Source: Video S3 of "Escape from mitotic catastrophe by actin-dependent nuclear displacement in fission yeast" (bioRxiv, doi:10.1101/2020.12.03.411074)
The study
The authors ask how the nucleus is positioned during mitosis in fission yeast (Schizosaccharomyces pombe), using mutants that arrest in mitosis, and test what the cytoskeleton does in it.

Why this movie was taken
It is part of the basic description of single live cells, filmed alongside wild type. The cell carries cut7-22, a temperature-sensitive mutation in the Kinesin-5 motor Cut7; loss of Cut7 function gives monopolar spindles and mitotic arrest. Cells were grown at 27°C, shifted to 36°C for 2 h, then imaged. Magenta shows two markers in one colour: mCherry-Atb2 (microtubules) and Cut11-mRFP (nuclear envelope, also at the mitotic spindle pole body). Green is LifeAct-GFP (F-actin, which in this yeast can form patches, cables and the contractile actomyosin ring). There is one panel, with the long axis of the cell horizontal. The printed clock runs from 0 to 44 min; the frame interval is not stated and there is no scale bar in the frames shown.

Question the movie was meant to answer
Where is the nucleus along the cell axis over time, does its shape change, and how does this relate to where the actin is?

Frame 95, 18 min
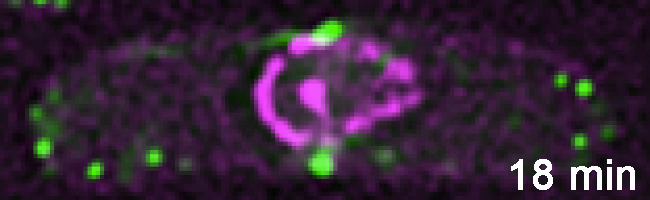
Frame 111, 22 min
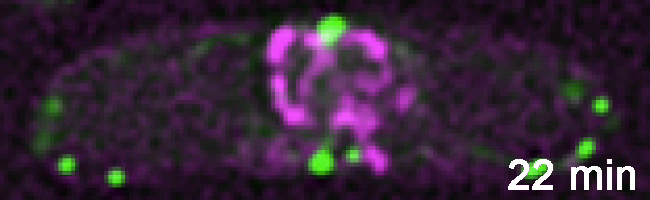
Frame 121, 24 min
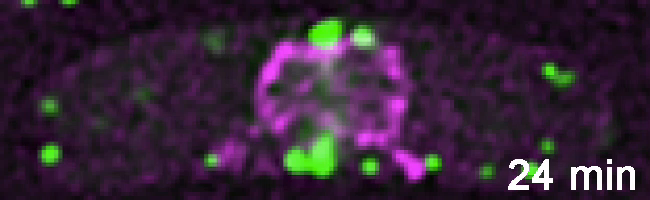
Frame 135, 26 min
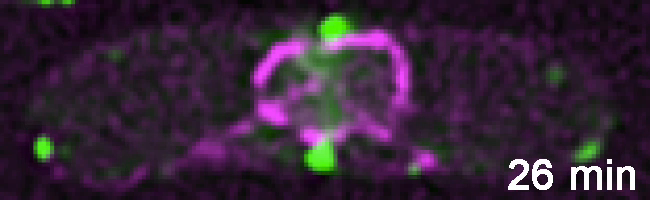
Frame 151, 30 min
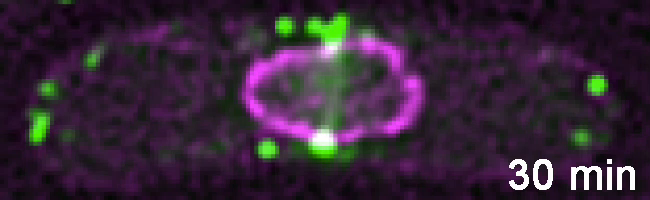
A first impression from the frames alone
Two Atb2/Cut11-channel rods leave the nucleus on either side of the ring and head for opposite tips as the monopolar mass disappears. A bright focus appears outside the envelope beside the ring spot at 20 min, while the dense intranuclear Atb2 mass is still present. By 21 min the mass is gone and the focus is brighter. It becomes a short rod that detaches and moves toward its tip by 25-26 min. From 23 min a second, fainter arm projects from the same long side on the other side of the ring. A post-anaphase array nucleated at the ring could give this symmetry, and would mean the array forms without anaphase spindle elongation. Alternatives are expulsion of spindle material or a pole through the envelope, or Cut11-lined tethers. A compact rod that moves is not an obvious match for a simple growing array. This may be the point where the cell leaves arrest.

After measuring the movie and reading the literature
Rods leave the nucleus near spindle collapse
In three of three untreated cells opened of a fission yeast mutant with one-poled spindles, a short bright rod leaves the edge of the nucleus and drifts away, and in the two cells where it could be measured this came within about a minute of the spindle's collapse; what the rod is made of is untested.

What is untested comes first. No movie with a detached rod separates tubulin from Cut11, marks the poles, gives a z-stack or carries a marker of mitotic exit. Composition, cause and exit are therefore inferred.

What is seen. In this cut7-22 cell, filmed at about 45 real one-minute images, a bright focus appears outside the nucleus at 20 min. It becomes a rod whose peak moves about 77 px toward the right tip by 26 min, at 15-20 noise units, against a maximum of 6.5 in 60 control boxes. It is detached at 25-26 min. The left arm is real but faint and stays joined to the nucleus, so the symmetry is partial. Bright spindle pixels fall from 370 to 28 between 20 and 21 min and to 0 at 23-26, with a small return (88, 20, 4) at 27-29 that may be envelope.

Does it repeat? A detaching rod occurs in 3 of 3 untreated cut7-22 cells opened: S3, S2 and S9. Its timing against spindle loss was measured in two, and was within about a minute in both, though S2 rebounds briefly to 147 pixels at 28 min. The LatA and cdc12-112 cells, one each, keep the mass and show no drifting rod in the frames viewed, but both have beads at or outside the envelope, and one cell each cannot link the rod to actin. A cut7-22 cell in Fig S1C elongates an intranuclear bundle instead, so the sequence is not universal.

What is it? A ring-nucleated array, the first reader's lead idea, is disfavoured: the rod emerges 100-140 px from the ring in S2 and S9, and in S3 about 8 min before ring constriction. By eye, intranuclear lines point to the exit site in 3 of 3. In two-colour Fig 2D, one other cut7-22 cell has tubulin-only bundles outside the nucleus after its mass is gone. The best reading is spindle collapse with bundles passing beyond the envelope. The main rival is a membrane bead: four tubulin-free Cut11 foci were measured in S6.

The source displays such structures in Figs 1C, 1D, 2D and 3A; I found no comment in the text searched. Fig 4 and Fig S2 were not opened. Nuclear tethers driven by unanchored spindle ends are known, as is exit without a working spindle. What is left is a detaching rod in three cut7-22 cells and its timing in two. A two-colour movie with a pole marker would decide.

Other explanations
1. Cut11-rich membrane bead or tether without tubulin, about 28% for the rod. For: in S6, four Cut11 foci at or beyond the envelope have green peaks 115-245 but Atb2 34-54, within cytoplasmic noise (maxima 55-59); S5 has similar beads. Against: these stay near the envelope; none was seen to become a drifting rod.

2. Array nucleated at the ring or other new cytoplasmic microtubules, about 12% for the rod. For: in S3 the rod starts about 30 px from the lower ring spot and there are two arms. Against: in S2 the emerging tip is about 140 px from the ring (x=191 versus 331) and in S9 about 100 px (the S9 search box began at x=395, so this is approximate). In S3 it precedes the authors' 28-min constriction arrow by about 8 min. A cut7-22 cdc7-24 cell, SIN-defective, also shows lines at 28-36 min. The left arm alone could still be ring-derived.

3. A spindle pole leaving the nucleus, about 7%. Cut11 marks poles too. In Fig 2D the bright Cut11 focus stays at the nuclear edge at 40 min (1 cell).

4. Focus change or unrelated bundle, about 3%. Rods in 3 of 3 untreated cells argue against it; z-stacks would be needed to exclude it.

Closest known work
Nearest opened: PMC1993828 (passages): unanchored spindle ends in cut11-2, msd1-null, mia1 overexpression or laser-cut spindles push out a single nuclear tether. Same: bundle-driven protrusion. Left as new: the detaching rod in 3 of 3 untreated cut7-22 cells and its timing with spindle collapse in 2 of 2 measured.

PMC7814194 (opened, passages): published version of the source; cites Toya 2007, Yukawa 2015 and Syrovatkina & Tran 2015 for kinesin-14-complex mutants whose protruding spindle microtubules reach the tip. Same: protrusion toward a tip. Different: other mutants, sustained protrusions. Those three papers were not opened, so the closest prior report may be among them.

PMC2953530 (opened, passages): cells without a working spindle (cdc11-119 with MBC, cut7-446) leave mitosis or divide the nucleus. Same: exit without a functional spindle. Different: no rods in the passages read.

Openings only: PMC10047812 (post-anaphase array); PMC4918325 and PMC2989437 (Mto1/2 and cytoplasmic nucleation).

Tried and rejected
Material budget: a disc on the mass gave about 176,000 units at 20 min and one on the rod 60,000-108,000 at 20-25 min, but clipped pixels and included envelope make it unusable; the mass disc also still read 176,000 with the rod focus already out. First ROI null was envelope-contaminated and was replaced by 60 cytoplasmic boxes. A tracker with a centroid box missed the rod while it touched the envelope; edge positions were used. S9 centroids are irregular (442-470 late on) and its display is strongly stretched, so no S9 speed is given. Wild-type cytoplasmic bundles peak at 234-243, so brightness cannot tell tubulin from Cut11. Wild type also shows a magenta bead beside a nucleus at 10 min as its spindle breaks down, so a bead near spindle loss is not unique to the mutant. In S5 bright pixels fell from 1388 to 449 in the first 4 min, then ranged 293-611.

